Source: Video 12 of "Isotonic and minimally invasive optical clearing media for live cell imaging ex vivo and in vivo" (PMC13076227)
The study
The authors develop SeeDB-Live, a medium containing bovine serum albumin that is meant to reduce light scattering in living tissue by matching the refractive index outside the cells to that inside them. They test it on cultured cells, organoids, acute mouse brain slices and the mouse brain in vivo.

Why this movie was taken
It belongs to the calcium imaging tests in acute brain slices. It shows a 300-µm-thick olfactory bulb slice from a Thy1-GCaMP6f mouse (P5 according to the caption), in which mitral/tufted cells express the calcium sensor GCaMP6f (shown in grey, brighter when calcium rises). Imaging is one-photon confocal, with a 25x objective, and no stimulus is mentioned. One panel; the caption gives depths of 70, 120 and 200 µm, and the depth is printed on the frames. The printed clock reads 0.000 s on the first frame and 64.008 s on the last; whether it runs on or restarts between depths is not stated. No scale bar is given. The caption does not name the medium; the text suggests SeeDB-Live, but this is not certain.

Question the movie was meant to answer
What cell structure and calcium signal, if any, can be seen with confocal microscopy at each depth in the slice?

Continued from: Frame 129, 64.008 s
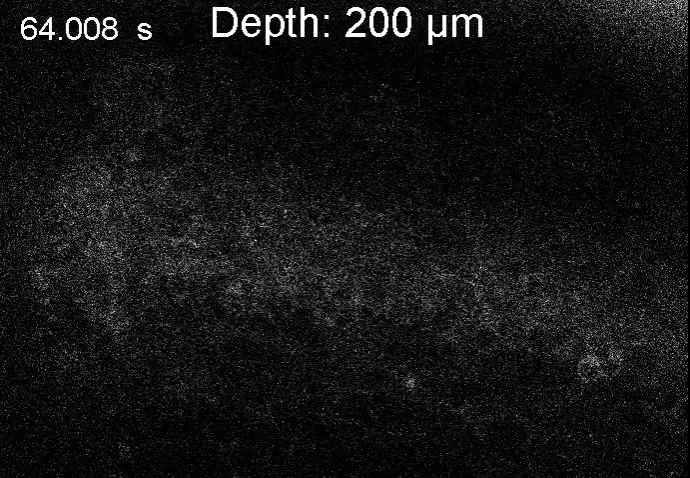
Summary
Mitral/tufted cells, the olfactory bulb's output neurons, receive excitation in glomeruli through apical dendrites and meet granule cell inhibition along lateral dendrites. GCaMP6f reports calcium entering them, mostly during spikes. With no stimulus mentioned, these cells alternated between local group bursts and lulls. At 70 µm, neighbouring cells and their dendrites lit up by 3 s, with changing membership to about 8 s; activity then became sparse, with one cell bursting at 9–12 s and again at 29–30 s, and a second episode built from about 39 s, spread over several groups and ended by 54 s. At 120 µm, a separate recording, an episode ran from about 5 to 20 s. A lull followed, broken at 39.624 s by an apical dendrite and its tuft, and a second episode ran from about 55 to 64 s. At 200 µm, single cells fired in turn, a compact group and a long dendrite burst at 29 s, activity faded by 37 s, and sparse single-cell events followed from 50.800 s. Shared glomerular excitation probably recruits groups, while inhibition or synaptic depression may end bursts; neither was tested.

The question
The movie answers this clearly for what is visible, but only partly for how depth limits imaging. At 70 µm, somata with dark nuclei, apical and lateral dendrites, probable axons and glomerulus-like patches can be seen, with strong calcium changes (44.704 s). At 120 µm, single somata and thick dendrites remain clear when active (11.176 s), and one apical dendrite can be followed to its glomerular tuft (39.624 s). At 200 µm, resting cells are barely visible (24.384 s), yet bursts reveal somata and a long dendrite (29.464 s), and single-cell events persist (50.800 and 56.896 s). Each depth samples different cells at different times, so weaker signal could reflect scattering, lower activity or both. Without a control medium, the movie cannot show that SeeDB-Live improved depth. A companion confocal movie at 100 µm (P13) does show a dimmer, less detailed control panel, but at another age and only one depth.

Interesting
First, widespread episodes recur after lulls of roughly 30 s or more at 70 and 120 µm. Some sites join both, including a glomerulus-like patch at 70 µm and a forked-dendrite cell at 120 µm. In other work, neonatal bulbs generate such activity themselves through glutamate passed between mitral/tufted dendrites, glomerulus by glomerulus from about P3 [PMC11873734]. Recurrence is clear, but two episodes per plane cannot establish a rhythm. Longer recordings with glutamate or GABA receptor blockers, in control medium too, would test the mechanism and any effect of the medium.

Second, groups of neighbours burst together beneath glomerulus-like patches, while other cells fire alone and repeatedly. Shared glomerular drive may need a threshold to recruit sister cells; at 120 µm a tuft lit at 39.624 s without any group of somata joining. I am moderately confident of the local synchrony, but not of shared glomeruli. Dye filling to trace apical dendrites, paired recordings and gap-junction block would test this.

Third, some dendrites brighten before their somata, as at 44.704 and 48.768 s at 70 µm. This could mean local dendritic spikes or glomerular input, but confidence is low because dendritic calcium changes faster and frames are one to two seconds apart. At 120 µm a deep process even brightened before the tuft. Fast line scans with somatic patch recording would decide.

